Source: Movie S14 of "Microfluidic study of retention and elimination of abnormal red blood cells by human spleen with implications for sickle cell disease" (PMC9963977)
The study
The authors build an oxygen-controlled spleen-on-a-chip. One module has narrow slits; the other (M-Chip) has macrophages cultured on the floor of a blood channel, beneath a gas channel that sets the oxygen level through a permeable membrane. They use it to study how red blood cells (RBCs) are held back and eliminated.

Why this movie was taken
It belongs to a separate set of M-Chip experiments in which the gas is changed during one recording. RBCs from patients with homozygous sickle cell disease (SS RBCs; their haemoglobin S can polymerise at low oxygen) are with human THP-1 macrophages. In these experiments, cells were incubated deoxygenated for 30 min, then switched back to oxygenation. The printed words "Deoxygenation" and "Reoxygenation" mark the phase. Single greyscale transmitted-light view, with no fluorescent marker. Played 64× faster than real time; no clock or scale bar is visible in the frames supplied.

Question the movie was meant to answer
How do SS RBCs and macrophages interact under low oxygen, and what, if anything, changes in RBCs inside and outside macrophages when oxygen is restored?

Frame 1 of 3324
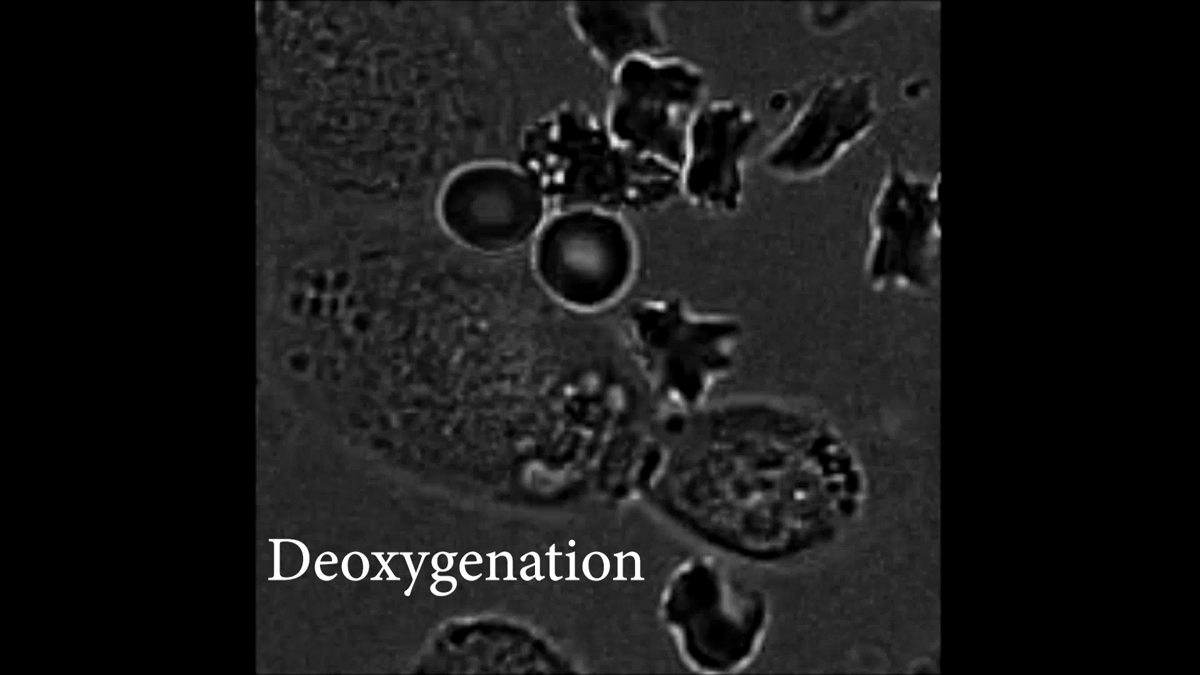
Human THP-1 macrophages share this chip floor with red cells from a sickle cell patient, and low oxygen has already changed many of those red cells. When haemoglobin S gives up its oxygen, it can polymerise into stiff fibres that push the membrane into points and ridges. That explains the angular, jagged and star-shaped cells here, although no earlier oxygenated frame shows their starting shapes. Two neighbouring red cells remain smooth and rounded, so they probably contain little polymer, perhaps because they have more fetal haemoglobin, less concentrated haemoglobin, or come from a transfusion.

The macrophages are the broad, thinly spread cells with granular cytoplasm, plus a more compact one packed with vesicles. They normally recognise altered red cell surfaces, bind them, engulf them and digest them in phagosomes. A star-shaped red cell lies against the junction of two macrophages, and others crowd around a dark, granular body whose identity is unclear. Contact is visible, but a single frame cannot prove adhesion or engulfment, and the vesicles need not contain red cell material.

Restoring oxygen should melt the polymer. The test is which red cells then recover their shape, whether they let go of the macrophages, and whether any already engulfed cells respond too.

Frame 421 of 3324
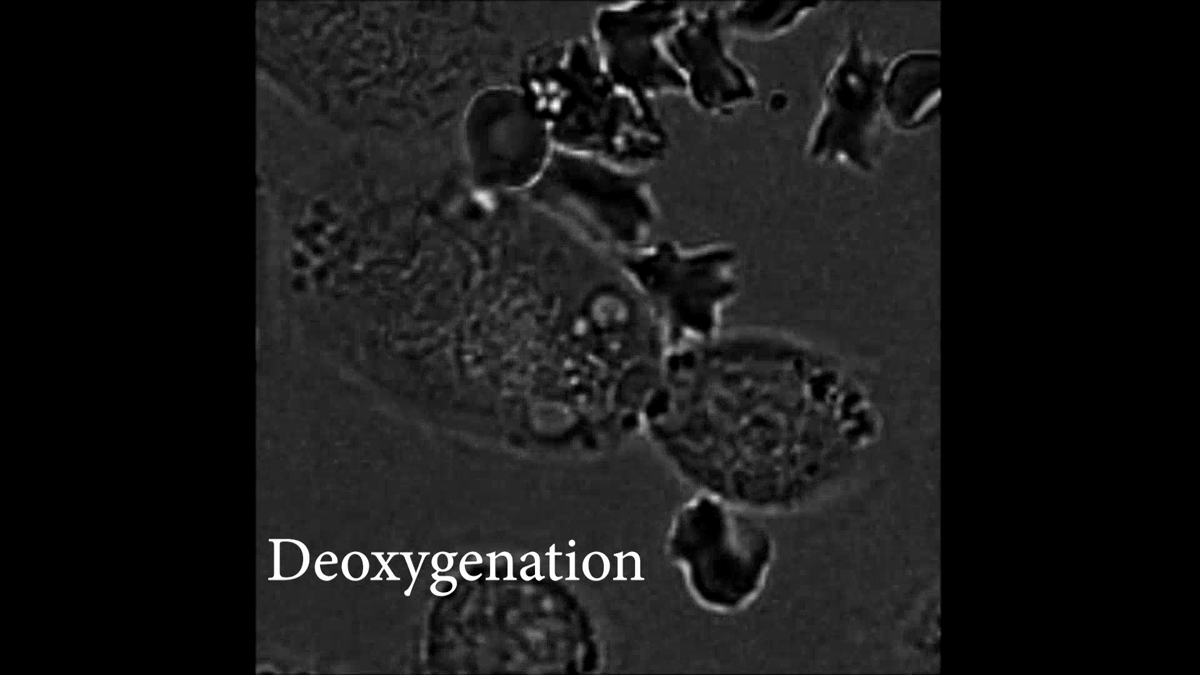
Low oxygen is still acting on the red cells, and one of the two that started smooth no longer resists. The one nearer the star-shaped cell stays a round disc through frame 343, then becomes an oval by 349 that is no longer than the disc was wide. Tipping onto its edge would do that. It then lengthens by about a fifth by 421 and becomes angular along the large macrophage's edge, which tipping alone would not produce. Late haemoglobin S polymerisation would fit, since fibres nucleate after a delay that varies between cells, and pulling by the macrophage could add to the change. Its initial roundness therefore probably did not mark lasting resistance to sickling.

Its smooth neighbour drifts away from the dark granular body around frames 109-229, then rests against it again, so that contact is loose at first. It stays round, and its paler spells come and go with focus, so haemoglobin loss and engulfment are not shown.

The star-shaped cell keeps its points and its place by the macrophage junction while that neighbour moves, which makes real adhesion more likely. The notched red cell also comes up against the compact macrophage, without visible uptake.

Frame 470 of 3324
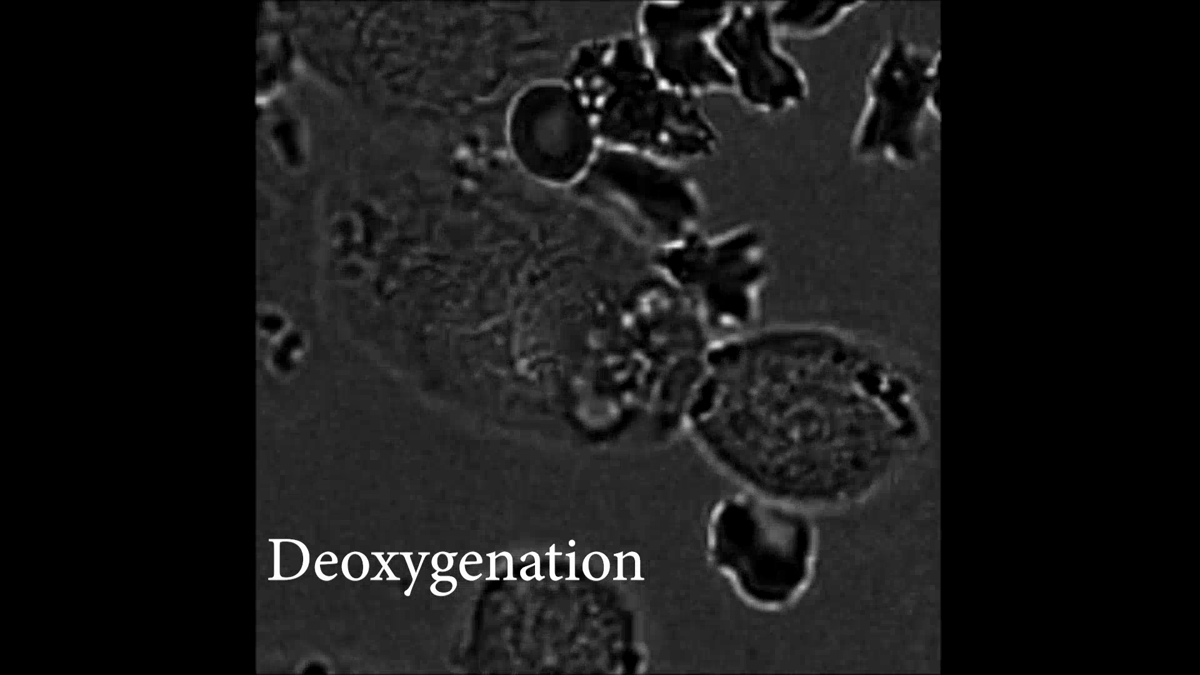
The red cells are now holding their deoxygenated shapes, while the large macrophage remains active. The star-shaped cell keeps its points beside the macrophage junction, and the newly elongated cell stays lined up along the macrophage's edge without rounding up. Stiff haemoglobin S fibres would hold both shapes, and their steady contact fits adhesion, although no visible membrane closes around either cell.

The smooth red cell beside the dark granular body is still intact and rounded. Its interior and rim again alternate between pale and dark as focus changes, so it shows neither haemoglobin loss nor spreading.

A bright granule near this cell's lower edge moves roughly half a red cell's width or more away, across the macrophage region, while its neighbours stay put. It is probably a vesicle carried along the macrophage's cytoskeleton, or a particle on its surface, and its contents are unknown.

The notched red cell becomes blockier against the compact macrophage, through further polymerisation or slight turning; uptake is not shown.

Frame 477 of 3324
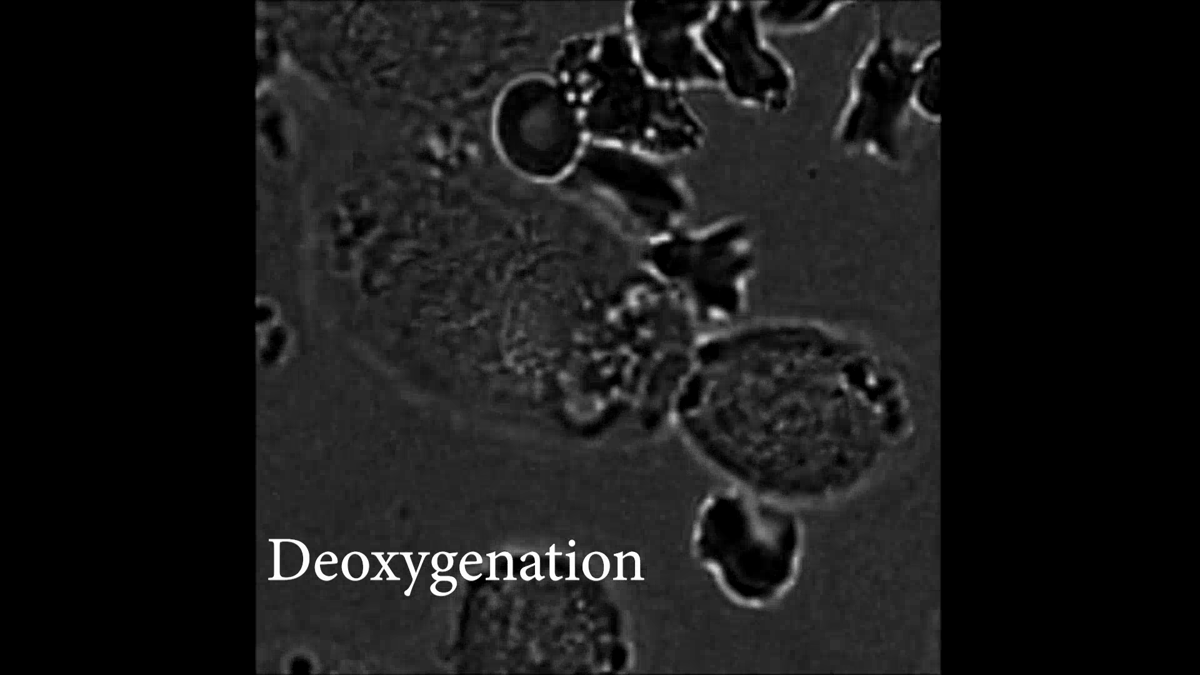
The red cells remain locked in their deoxygenated shapes, as expected while low oxygen keeps haemoglobin S polymerised. The star-shaped cell retains its points, and the elongated cell still lies along the large macrophage's edge. Nearly everything moves together within a few frames, so the field has shifted rather than the cells having migrated. Cells lying free move by the same amount, so this jump does not test how firmly either red cell is attached.

The notched red cell shows its indentation more clearly again, facing the compact macrophage. Its blockier look earlier was therefore probably tilt or focus rather than further polymerisation. A fold in a stiffened membrane could make this notch, or the macrophage could be pressing into it, but no engulfing cup is visible.

The smooth red cell stays rounded beside the dark granular body, still without obvious sickling. No red cell is seen entering a macrophage.

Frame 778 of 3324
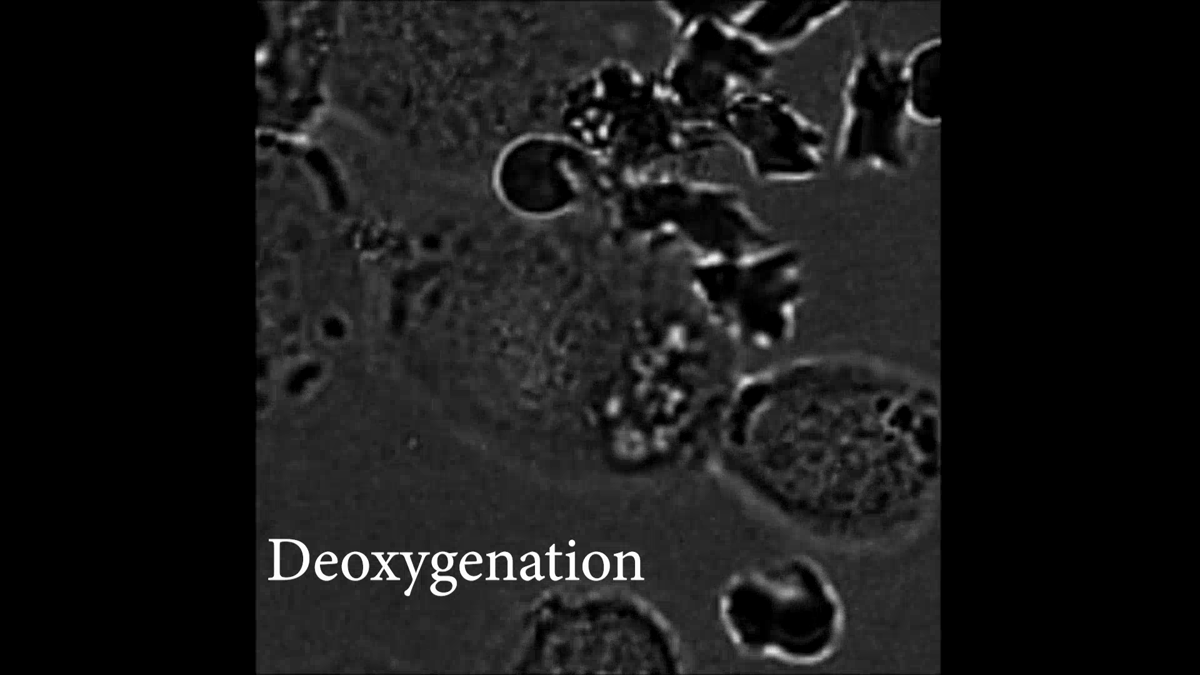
A macrophage now appears to engage the smooth red cell. The side facing the dark granular body is briefly indented around frame 625 and fills out by 643. It then caves in again, leaving a crescent by 691. When the cell rounds up by about 757 its outline is roughly a quarter narrower than before. Granular, ruffled material appears between it, that body and the elongated red cell. An advancing macrophage lamella pushing against or over it would fit, perhaps an early or partial phagocytic attempt that covers or nibbles away membrane. Local sickling, folding or tilt could also do this, and no closed cup is visible.

The elongated cell pulls away from the star-shaped cell, then meets it again, its outline now more ragged. This probably reflects macrophage movement, perhaps with more polymer. The star keeps its points near the junction despite turning slightly, which strengthens the case for attachment.

The notched red cell turns and separates from the compact macrophage by frame 527 and the gap persists, still under deoxygenation. Their contact was therefore weak or passing, and its notch does not depend on continued pressing by the macrophage.

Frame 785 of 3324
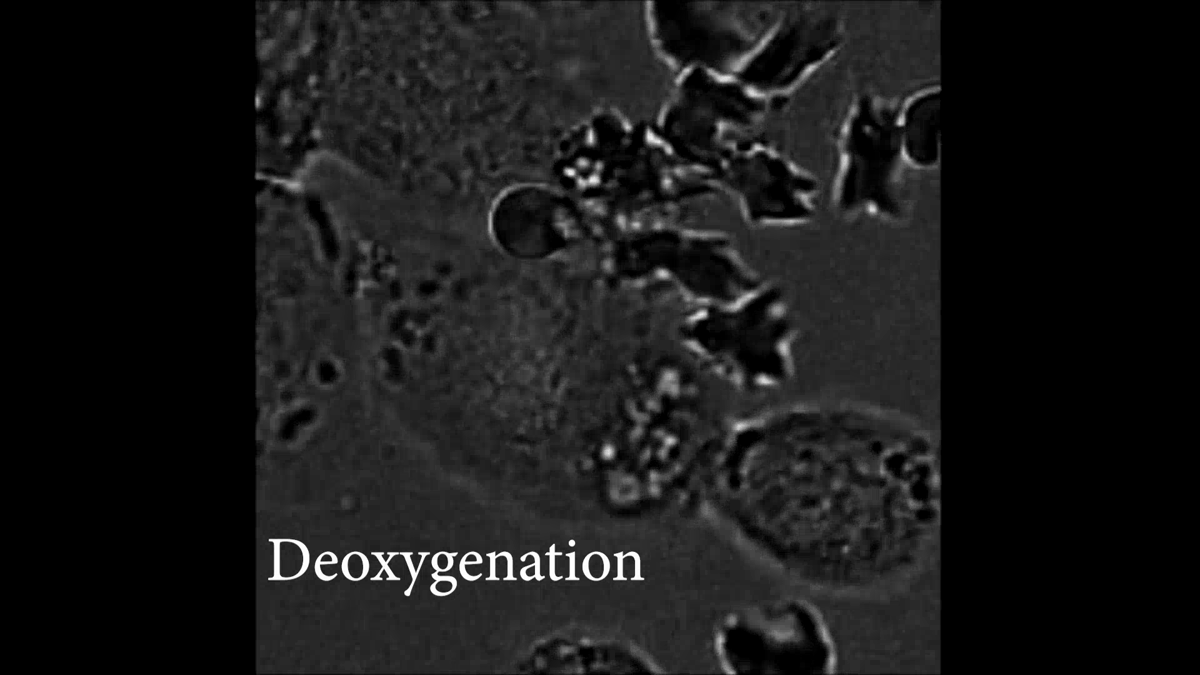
The red cells and macrophages hold the same arrangement over these few frames, still under low oxygen. Almost everything moves together, so the field has shifted again and the cells have not migrated. The star-shaped cell keeps its points, the elongated cell stays angular and touches it, and the notched cell remains clear of the compact macrophage. Polymerised haemoglobin S would keep these outlines rigid, and the unbroken contacts fit adhesion without proving it.

The smooth red cell keeps its round free side, while fine granular material now fills or overlies the side facing the dark granular body. That texture slightly favours macrophage membrane or cytoplasm lying against the red cell over a simple fold. Its indentation looks less sharply cut, but focus has changed too, so neither deeper engulfment nor release can be claimed.

The dark vesicles at the large macrophage's far margin stand out more clearly, probably also through focus. They do not show new uptake.

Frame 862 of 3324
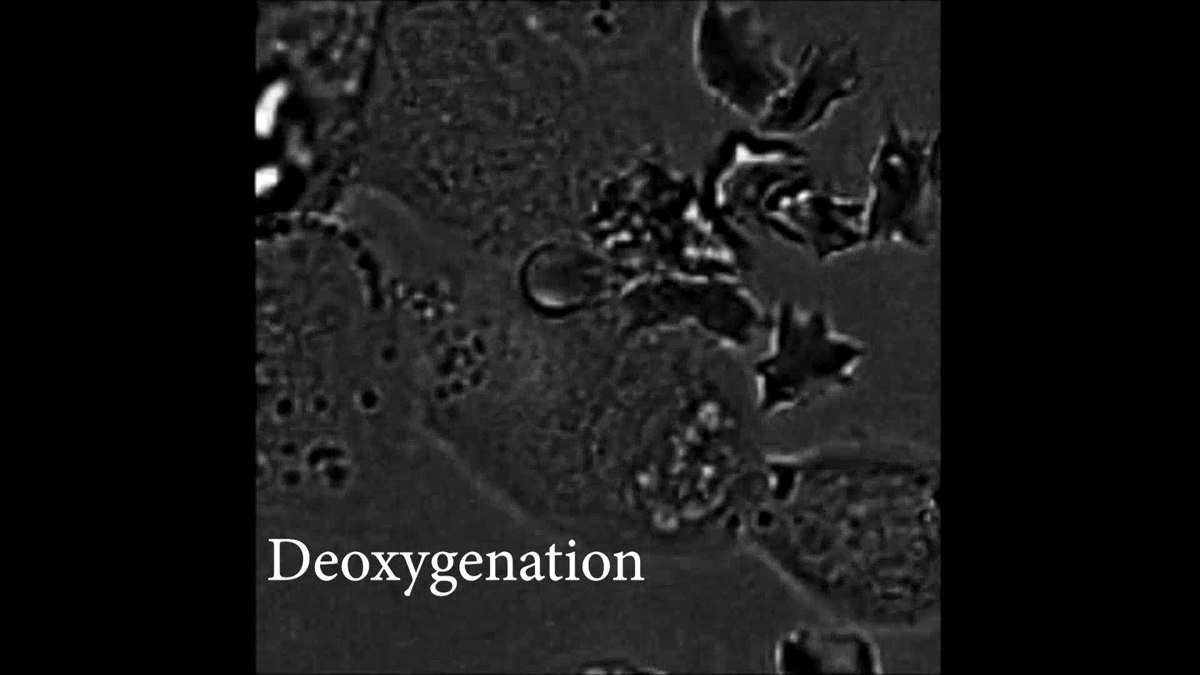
The cluster of deoxygenated red cells beside the dark granular body is being rearranged, probably by macrophage movement. A jagged red cell slides away from the body and meets the tall, spiky red cell by frame 811, then stays against it. Behind it, a neighbouring red cell loses its clear outline by frame 823, and a thick, curved ridge with nested folds replaces it. A macrophage lamella ruffling over that cell would fit, but the red cell tilting, folding or losing haemoglobin could look similar, so uptake is not established.

The smooth red cell keeps its round free side but now narrows toward the body, while the elongated cell is drawn closer to it, as though a macrophage were pulling both inward. The smooth cell's earlier notch is no longer distinct, so it was not a fixed sickling deformity.

The star-shaped cell turns, loses its ragged extension toward the large macrophage and parts from the elongated cell, yet keeps stiff points. Its attachment therefore looks weaker than I suggested.

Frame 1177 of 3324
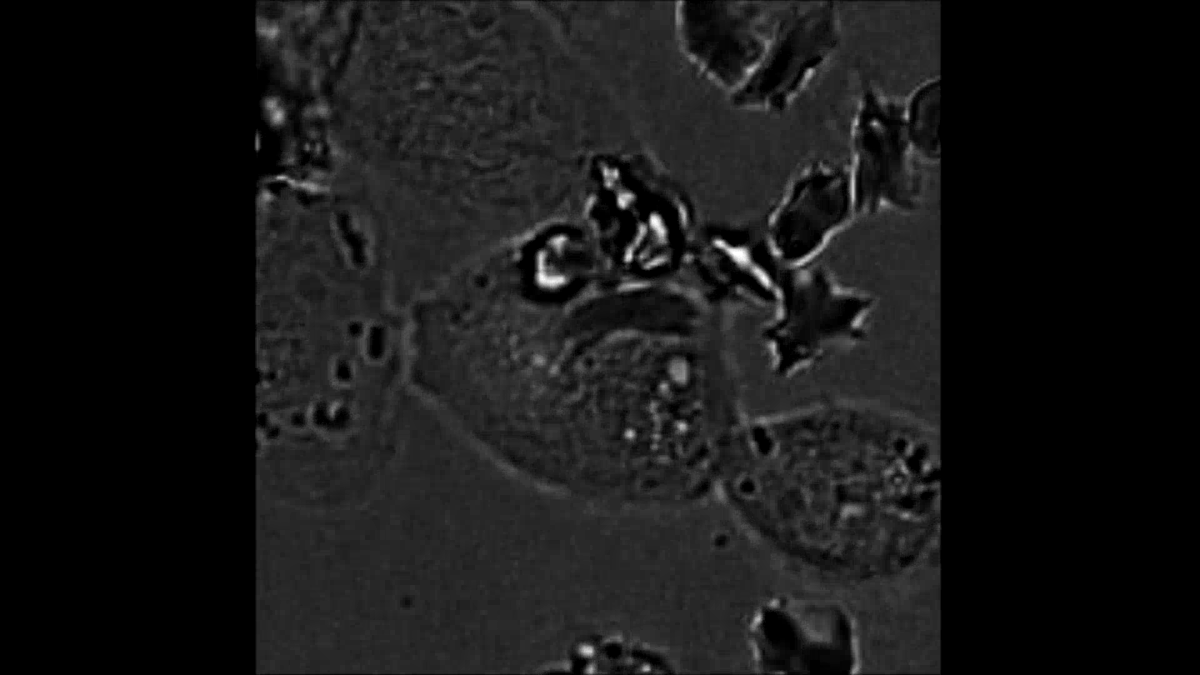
The large macrophage now appears to be taking in the elongated red cell. By frame 1019 its margin runs past the end of that cell, and the red cell's sharp tip and bright halo fade, leaving a soft, curved band within the macrophage's outline. Surrounding cytoplasm would weaken the halo in this way, so engulfment is now likely, although a red cell lying above or beneath the macrophage could look similar. The macrophage also draws in its broad lamella on the far side and becomes more compact.

The smooth red cell contracts into a dark-rimmed, bright-centred form at the macrophage's border, perhaps by tilting, rounding up or being partly enclosed. The jagged red cell repeatedly leaves and rejoins the tall, spiky one, showing loose contact and tumbling. The folded ridge moves separately toward the star-shaped cell.

The deoxygenation label has gone by frame 1177, but the star keeps its points, so no recovery is evident yet.

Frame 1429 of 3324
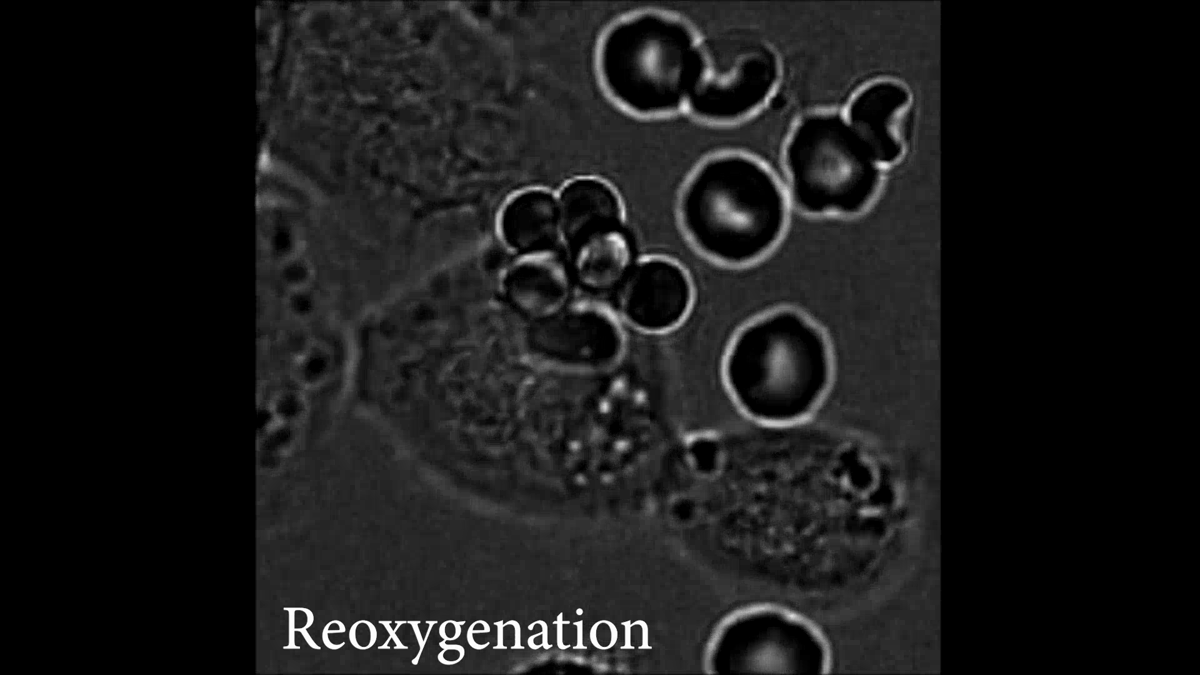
Oxygen is back, and the haemoglobin S polymer appears to be melting. The reoxygenation label shows by frame 1249. The star-shaped cell still has its points at 1255, loses the long ones by 1261, is a scalloped disc by 1267 and is nearly round by 1303. The notched cell follows the same course, so polymer probably held its notch. Outlines then smooth more slowly, while two cells remain cupped or crescent-shaped, perhaps from folding, tilt or lasting membrane damage.

The dark band inside the large macrophage starts to shorten within the same few frames and becomes a compact oval, but stays within its margin. This supports an engulfed sickled red cell whose polymer also melts, since oxygen diffuses through membranes, though position above or below remains possible.

The tangled mass and folded ridge resolve into small round cells, clustered with the once-smooth cell at the macrophage. They were therefore probably sickled red cells, rather than the macrophage ruffles I proposed. These five bound cells are only about two-thirds as wide as the free discs, and recovering shape has not released them.

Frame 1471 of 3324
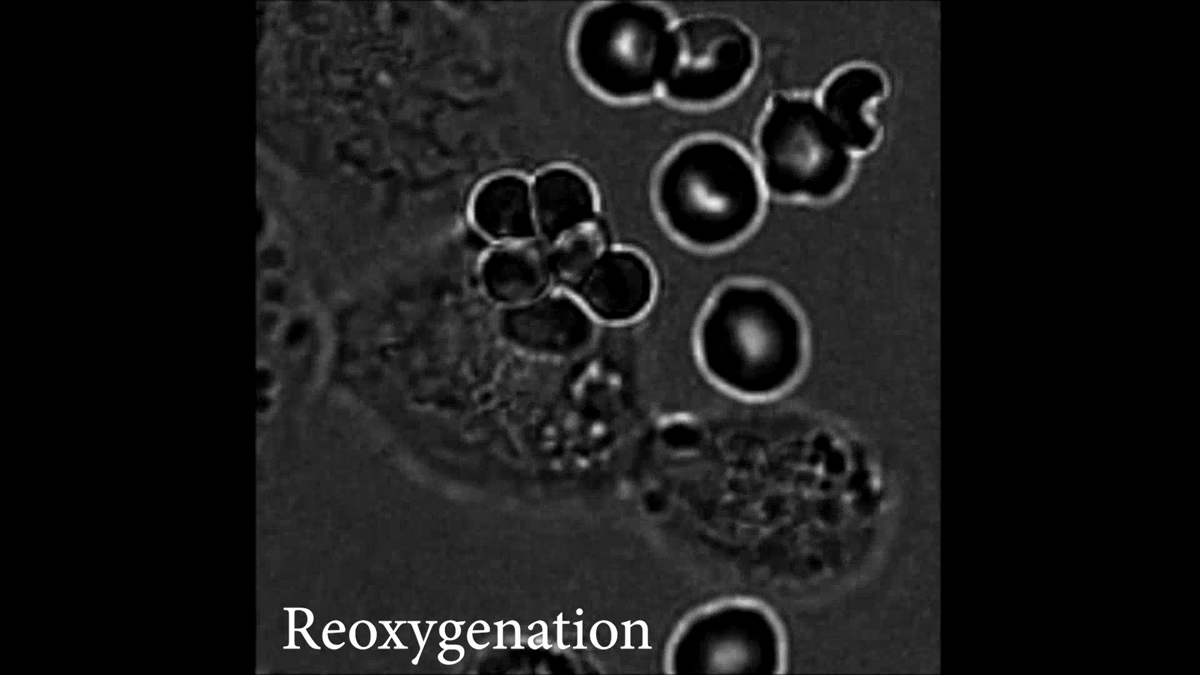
Recovery continues slowly in red cells that lagged after oxygen returned. The cupped cell attached to a free disc fills out from a crescent with a faint far edge to an almost complete oval, leaving a curved inner dimple. At least part of its shape was therefore a reversible fold rather than lasting membrane damage, probably opening as residual polymer melts and the membrane relaxes. The other crescent stays cupped, and the disc touching it remains scalloped, so recovery differs between cells.

The small round cells at the large macrophage pack closer together: two come to share a flattened border, and the outermost moves inward. Flattening fits softer, depolymerised contents, while the macrophage may be drawing the cluster together. Their bright rims persist, so uptake remains unproven.

The oval within the macrophage's margin stays put and loses rim brightness. Deeper enclosure would fit, but focus changes too; digestion is not shown.

